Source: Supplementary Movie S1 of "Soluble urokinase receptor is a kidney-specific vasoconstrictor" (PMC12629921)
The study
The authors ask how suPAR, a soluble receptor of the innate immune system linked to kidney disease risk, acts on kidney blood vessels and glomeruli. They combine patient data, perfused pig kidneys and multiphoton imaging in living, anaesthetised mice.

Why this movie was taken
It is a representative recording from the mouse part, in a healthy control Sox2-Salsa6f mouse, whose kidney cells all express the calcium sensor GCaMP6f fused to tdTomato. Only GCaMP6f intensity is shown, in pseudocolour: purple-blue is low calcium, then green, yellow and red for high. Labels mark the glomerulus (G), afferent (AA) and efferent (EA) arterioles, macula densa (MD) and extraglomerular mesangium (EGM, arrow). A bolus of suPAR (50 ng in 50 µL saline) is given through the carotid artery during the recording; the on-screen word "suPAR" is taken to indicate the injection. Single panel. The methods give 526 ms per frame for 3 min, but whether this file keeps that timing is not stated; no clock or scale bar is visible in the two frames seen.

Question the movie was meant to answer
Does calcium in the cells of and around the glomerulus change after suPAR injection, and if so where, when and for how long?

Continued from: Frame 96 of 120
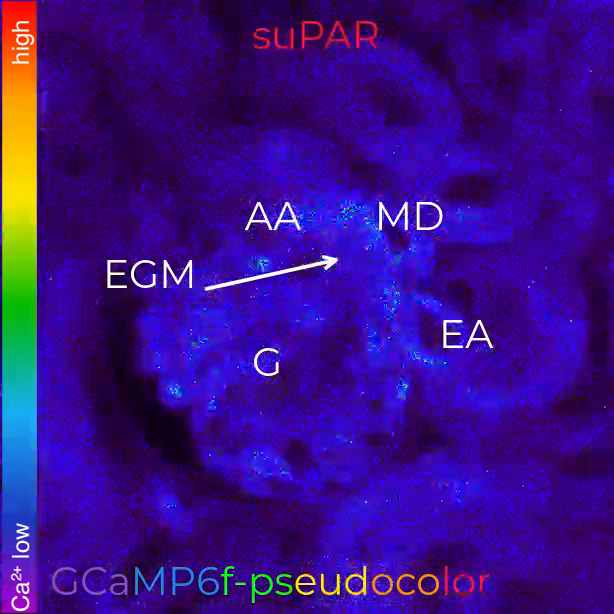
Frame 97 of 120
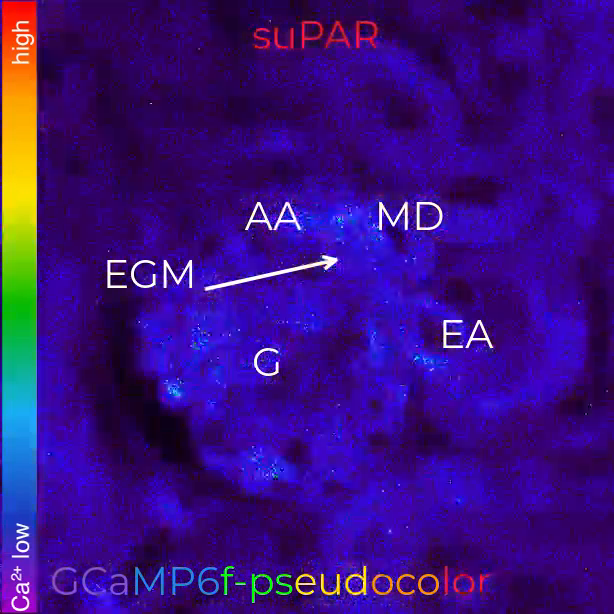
The vascular pole comes still closer to rest, but a single-frame drop this widespread is probably not calcium clearance alone. GCaMP6f on the afferent side weakens from the small focus beside the macula densa to a few faint points at frame 97, and the efferent root and the strip along the macula densa dim with it. Tissue outside the glomerulus, including tubule beyond the macula densa, darkens slightly in the same frame, so a small plane shift probably adds to any real fall.

The efferent arteriole's lower wall keeps a short, weak signal, as do the tuft spot beside Bowman's space and the lobule farthest from the arterioles. That makes the wall the clearest remaining signal at the pole, perhaps from slower clearance there, though one frame cannot show this.

The spot at the tuft's edge near the afferent arteriole is gone, so it was flicker or brief movement into the plane rather than a sustained calcium rise. No new wave starts, and neither arteriole visibly narrows.

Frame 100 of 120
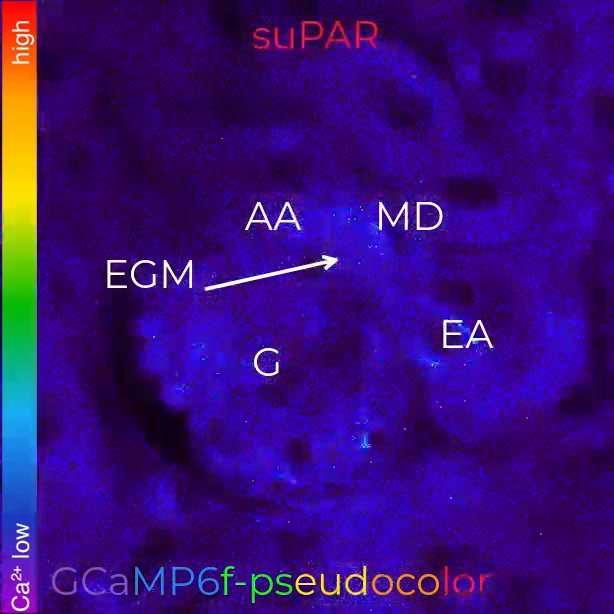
The vascular pole is now nearly back to its resting calcium level, with no second response to suPAR, and the tissue as a whole has returned to its baseline brightness. On the afferent side, GCaMP6f holds its weak signal through frame 98, then falls to a faint haze by frames 99 to 100. The tubule and capillary outlines of the baseline are largely back as well, so the general rise and fall since injection went together with a slow excursion of the imaged plane. The afferent-side signal had already fallen ahead of its surroundings, so that decline was probably real clearance. The efferent arteriole's lower wall still keeps a small, weak signal, which supports slower recovery or repeated activity there, though denser sensor could look similar.

In the tuft, the spot beside Bowman's space and the lobule farthest from the arterioles stay raised to frame 98, then dim together at frame 99. Such a shared one-frame fall suggests movement out of the plane adds to any calcium removal. A tiny new spot appears in the lower tuft, on the efferent side, at frame 100; it could be one cell starting to signal, but a single frame cannot exclude flicker or movement. No wave starts, and neither arteriole clearly narrows.

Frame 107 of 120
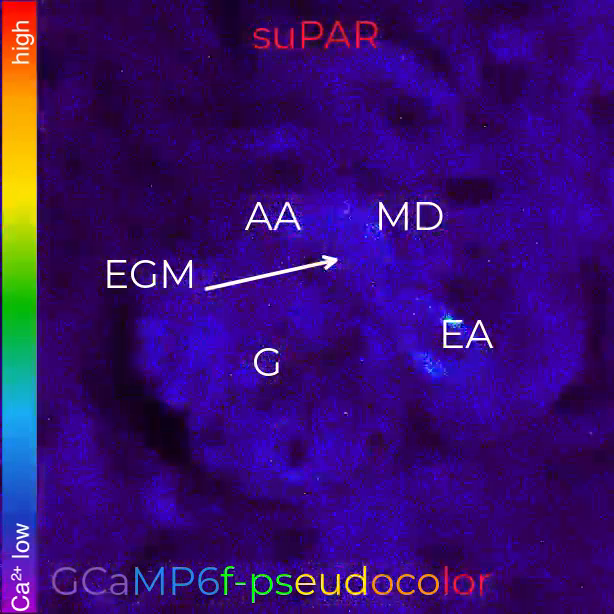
The efferent arteriole raises its calcium again, on its own, while the afferent end stays near rest. GCaMP6f strengthens in both efferent walls from frame 101, peaks at frames 104 to 105 in the cyan range with a few greener points, and is falling by frame 107. Because the walls rise together over several frames without the afferent side, mesangium or tubules, a local signal in contractile wall cells is likelier than movement alone. The same two walls flashed together at frame 35, before suPAR, more weakly and briefly, so this event is best read as the arteriole's own repeated activity. It also weakens my reading of the lower wall's lingering signal as simply slow clearance. The dark lumen shows no clear narrowing.

In the tuft, the spot seen at frame 100 fades by frame 102. A strip of cells beside the dark, probable capillary gap brightens at frame 105 and is nearly gone by frame 107, either a brief local transient or cells crossing the plane. Nothing visibly links it to the efferent rise. Coming this late, and with an efferent precedent in the baseline, neither can be assigned to suPAR.

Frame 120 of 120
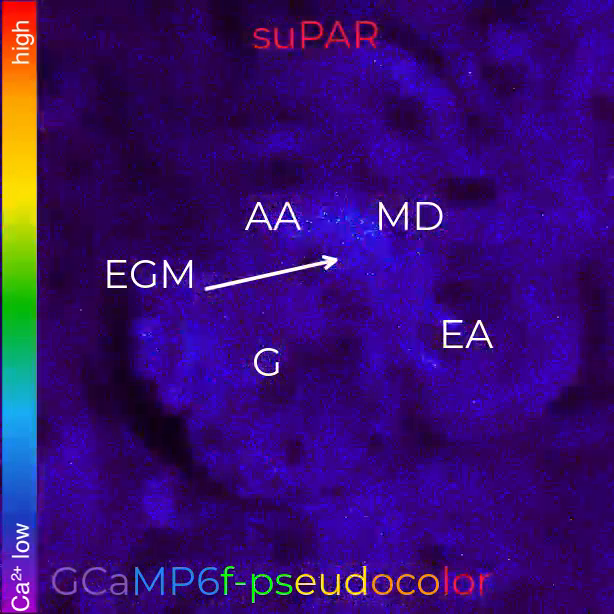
The efferent arteriole ends its late calcium rise, and nothing comparable follows elsewhere. GCaMP6f in both efferent walls falls from frame 107 and is close to rest by frame 113, with only faint flickers afterward. A rise and recovery within about a dozen frames fits a local transient in wall cells, with pumps then clearing the calcium.

The cells where the afferent arteriole, macula densa and extraglomerular mesangium meet look slightly brighter from about frame 114 to the end, still in the blue range. The change is only a few percent, and the field as a whole drifts up almost as much, so flicker in the region that was brightest at rest explains it at least as well as renewed release or entry.

The tuft stays near rest and no arteriole clearly narrows. Across the movie, the main local response began in the extraglomerular mesangium and its afferent end, some 15 frames after the suPAR label, and largely reversed. It rode on a slower brightening of the whole tissue that accompanied a plane shift; without a saline bolus, suPAR cannot be proven its cause.

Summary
The vascular pole controls glomerular flow: arteriolar muscle, renin cells and mesangium are coupled, and the macula densa signals to them. Calcium there can drive contraction and, in renin cells, restrain renin release. Through frame 44 this network was mostly quiet, but not silent: one cell or cluster outside the glomerulus fired (about frames 8–26), and both efferent walls flashed at frame 35.

suPAR is marked from frame 45. From frame 46 GCaMP6f rose slowly in tuft, tubules and vascular pole alike, crested near frame 74 and was back to baseline by frame 100. Bowman's space stayed dark, but tubule and capillary outlines changed and largely returned, so a plane shift is part of this. On top of it came a sharp local signal: the extraglomerular mesangium stepped up at frame 59, its afferent side at frame 60, and the efferent root peaked by frame 68. Tubule stretches ran through transients around frames 72–80. The afferent-side signal stayed clearly raised to frame 83 and had mostly cleared by frame 90. The efferent walls rose again at frames 101–113. Frames cannot be converted to seconds reliably, because 120 frames at 526 ms do not make 3 min and a frame is repeated just before the injection label.

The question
The movie answers this partly. Calcium rises after the suPAR label, most strongly in a band from the afferent end through the extraglomerular mesangium to the efferent root, starting about 14 frames after the label and lasting about 30 frames. The brightest cells lie between the afferent label and the arrow tip; the movie's legend assigns the strongest rise to the extraglomerular mesangium, while the pixels alone leave renin cells or arteriolar muscle possible. The tuft and the strip lining the macula densa show no early rise beyond that of the surrounding tissue, although cells at the macula densa's edge joined weakly around frames 79–82. Frames 1, 58, 63, 70, 90 and 120 show rest, general drift, peak, spread, recovery and return.

Cause remains unproven: this is one animal without a saline bolus, tissue moves through the plane, the tdTomato reference is not shown, and renin cells at the terminal afferent arteriole oscillate in calcium without any injection in other anaesthetised mice [PMC12695021]. Constriction cannot be judged, because the afferent lumen is not followed.

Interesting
1. *The mesangium leads.* The extraglomerular mesangium steps up one frame before its afferent side, while the macula densa strip shows no step. In other mice, macula densa calcium signals stayed within the plaque and did not conduct to vascular cells [PMC11142747], so a start in the mesangium itself, with gap-junction spread, is plausible. Confidence is moderate for the order and low for the mechanism. Faster, ratiometric imaging with gap-junction block would test it.

2. *The efferent arteriole fires alone, before and after.* The same two walls brighten at frame 35 and again at frames 101–113 while the afferent end stays near rest. I am fairly sure of both events. Because one precedes suPAR, the late one is probably spontaneous. Longer baselines, saline controls and muscle-specific sensors would show its natural rhythm.

3. *A tissue-wide rise hides the small responses.* Separate tubule stretches peak almost together at frames 73–76 during the general brightening, although one also appears to spread along its wall. Flow-evoked ATP release raises calcium in collecting duct [PMC3797415], so altered flow from the bolus could contribute, as could depth or suPAR. Confidence is high for the rise and low for its cause. A saline bolus, with GCaMP6f divided by tdTomato over a small volume, would separate these.

